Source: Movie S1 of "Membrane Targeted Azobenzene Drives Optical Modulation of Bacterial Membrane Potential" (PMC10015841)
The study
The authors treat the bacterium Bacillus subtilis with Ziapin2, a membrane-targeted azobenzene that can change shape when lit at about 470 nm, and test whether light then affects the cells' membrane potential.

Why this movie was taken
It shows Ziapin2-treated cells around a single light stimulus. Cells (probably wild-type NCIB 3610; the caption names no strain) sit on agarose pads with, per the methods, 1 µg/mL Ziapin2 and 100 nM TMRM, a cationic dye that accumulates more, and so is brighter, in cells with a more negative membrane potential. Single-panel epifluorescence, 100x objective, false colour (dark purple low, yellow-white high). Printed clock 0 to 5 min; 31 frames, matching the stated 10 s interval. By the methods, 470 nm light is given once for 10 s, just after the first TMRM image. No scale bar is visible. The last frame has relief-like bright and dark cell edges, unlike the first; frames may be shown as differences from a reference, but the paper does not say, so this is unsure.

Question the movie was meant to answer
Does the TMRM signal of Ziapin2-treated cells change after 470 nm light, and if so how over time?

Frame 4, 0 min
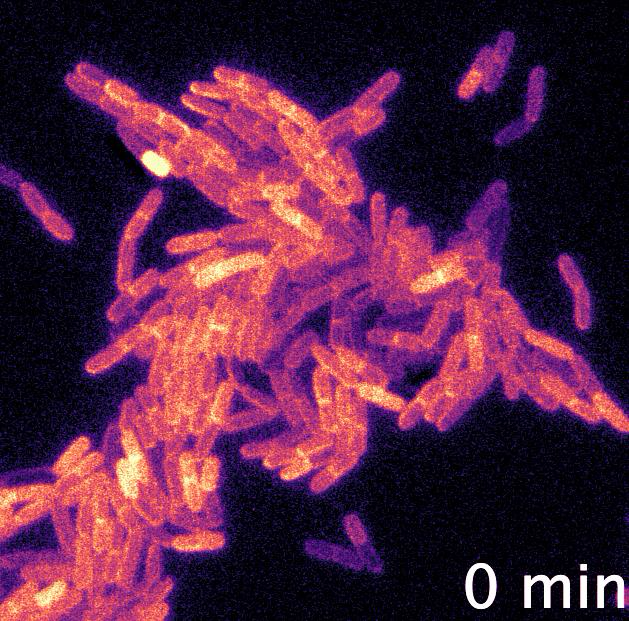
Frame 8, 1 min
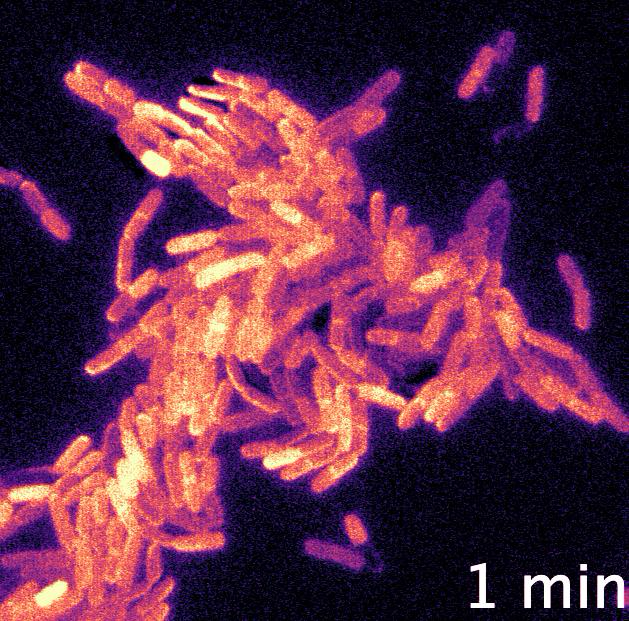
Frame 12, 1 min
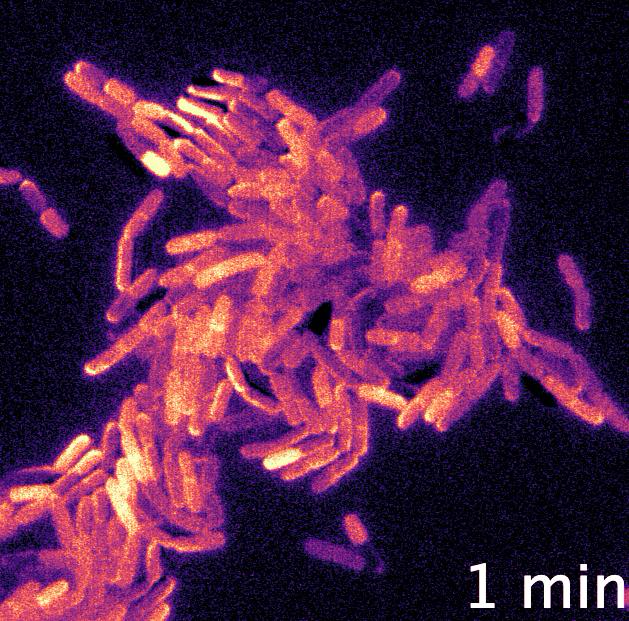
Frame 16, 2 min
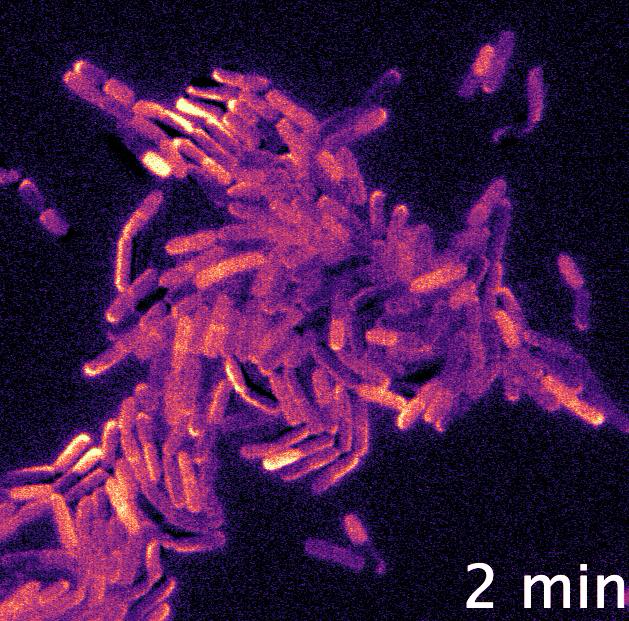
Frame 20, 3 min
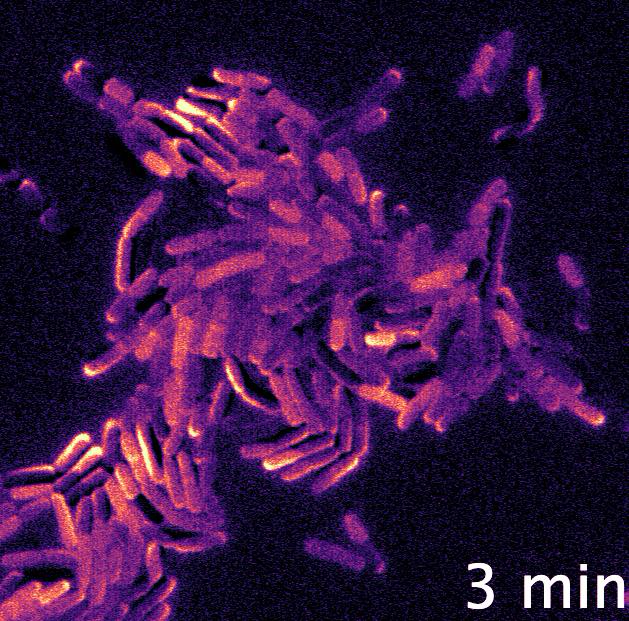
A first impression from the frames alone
Apparent sister halves of single rods follow different TMRM courses, with a sharp border, in most isolated rods. Seen: in the bottom rod one half brightens while the other falls near zero gain and stays there for minutes. In the far-right bent rod one half drops around frames 15-16 and is below background by about frame 28. The upper-right pair has one short bright compartment next to dim ones. The far-left rod also splits into unequal segments. Known: a completed septum isolates the cytoplasms of daughters. Inference: sisters with nearly the same history and light dose may repolarise, or respond at all, independently. Pole age, growth state or channel state could set the outcome. The pattern recurs where overlap is absent, so crowding does not explain it. Tilt of one half out of focus remains possible.

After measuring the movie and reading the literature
Joined sister bacteria can lose voltage separately
After a light pulse that brightens a voltage-sensing dye in these bacteria, cells joined end to end often brighten or fade differently with a sharp border between them, although on average such partners still resemble each other more than other neighbours.

When a rod-shaped bacterium divides, its daughters can stay joined. Do they share one voltage? Four tests could not be run: septum closure in this movie, raw resting signal, pole age, and dark controls at 10 s. One test went against the first reader: sisters are not independent.

The display matters. Frame 1 is black, as are the paper's time-zero panels, so the movie very probably shows change from the pre-light image with negatives cut off. 'Below background' therefore means little, and moving cells leave false edges. That contaminates the far-left chain and the bent upper-right pair.

Of six isolated end-to-end pairs, five split and one does not; three splits are clean. The bottom-right halves start equal (50, 55) and reach 154 and 31. The far-right halves rise together, then one drops at frame 15 while the other holds. In the short/long pair the short cell leads, then falls first. Differences between halves are 35-102 units in these three, against 2-10 within a half; the matched bottom-left rod shows 2. Borders are about as sharp as a cell tip.

Movie S2 repeats this: 24 of 32 pair observations split strongly in some frame, against 6 of 64 within-half controls, and the step across the border is larger in 27 of 32. Many cells were seen at both stimuli, so these are not 32 separate pairs. In clear cases the border lies at a brightfield constriction. Yet partners resemble each other more (0.42-0.63) than near neighbours do (0.12-0.26); undivided cells may inflate this. Which half is higher was not repeatable (4 of 12), a weak test.

The simplest account is ordinary: a closed septum makes two compartments that respond separately on top of shared history. Cause is untested. One-sided damage could explain lasting drops, and unequal resting signal could explain amplitude differences.

One event is more striking: a compartment falls from 141 to 9 for one frame and recovers while its apparent partner stays at 132. But it is one event. Only 2 of 17 dip candidates exceed all upward control blips, and most traces fade gradually.

The source figures plot means, one cell or a colony, and show uneven stills without comment; I found no sister analysis in the passages read. The nearest opened paper, PMC6907856, reports partial sharing of electrical state at division in B. subtilis (0.38) and less among neighbours (0.17). What is left as new is the direct view of joined partners splitting within minutes after a common pulse: a new case of a known kind.

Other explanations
1. Movement or tilt against a subtracted reference (about 10% as sole cause; certainly contributes). For: late relief edges; far-left end cell and bent lower cell shift or thin. Against: 3 clean pairs with uniform halves and a sharp border; drift at most 0.7 px; one-frame recovery; repeat in Movie S2. No z-stack, so tilt of an individual half is not formally excluded.
2. Unequal resting signal making equal fractional changes look unequal (about 10% as sole cause). Untestable after subtraction, and amplitude differences (bottom right, bent pair) cannot be put in mV. Does not explain the crossing courses of the short/long pair, the far-right timing difference or the dip.
3. Fixed old-pole/new-pole difference (under 10%): pole age untested; half order not repeatable, 4 of 12.
4. Damage or leak of one sister by Ziapin2 plus light (about 15% for lasting drops). Would also stop at the septum. Not excluded; recovery argues against it for the dip only.
5. Image fault, clipping or compression (under 5%). Within-half controls are flat (6 of 64) and dips occur in single compartments. Clipping does make 'below background' uninterpretable, and the dip's depth is a lower bound.
(Rivals 1, 2 and 4 can act together with the main explanation.)

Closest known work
PMC6907856 (opened, passages) is nearest. Same: in B. subtilis biofilms electrical on/off state is only partly shared at division (rho_div 0.38, 49 divisions) and less between neighbours (0.17). Differs: spontaneous biofilm signalling at lineage scale; the quantities are not the same as mine. Left as new: direct view of still-joined partners splitting within minutes after a common light pulse, and one reversible single-compartment dip.
PMC9847958 (opened, passages): gonococci with TMRM; 1-2 min single-cell de- or hyperpolarisation (about 15 mV), uncorrelated between neighbours, diplococci appear correlated; cites earlier uncorrelated hyperpolarisation in E. coli and B. subtilis. Differs: species, no photoswitch, no septum comparison.
PMC6511025 (opened, passages): B. subtilis electrical stimulus with single-cell traces; response depends on proliferative capacity, and it discusses cell-to-cell heterogeneity. No sister comparison in passages read.
PMC12021945 (opened by keyword only, no match): Ziapin2 follow-up in B. subtilis.
PMC11928028 (not opened, abstract): light-stress hyperpolarisation and local spiking in E. coli.

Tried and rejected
Full sister independence: rejected. Fixed half bias: 4 of 12, no support. Drift as cause: at most 0.7 px. Border blur as sign of tilt: not in the three clean pairs; fit failed for the bent pair. Intensity noise along a cell as cause of splits: 6 of 64 within-half against 24 of 32 sister comparisons above 120; at the laxer threshold of 80 the control rises to 21 of 64 against 27 of 32, so small splits are not claimed. General abrupt dips: 17 dips vs 10 blips, only 2 stand out; some candidates are repeat hits on the same place. 'Below background': meaningless after clipped subtraction. 'Most isolated rods': 5 of 6, but only 3 clean. First colour decoding was poor, replaced by luminance-based magma decoding. Movie S2 shows an undefined, saturating dF overlay, and each trace was zeroed at its own minimum.

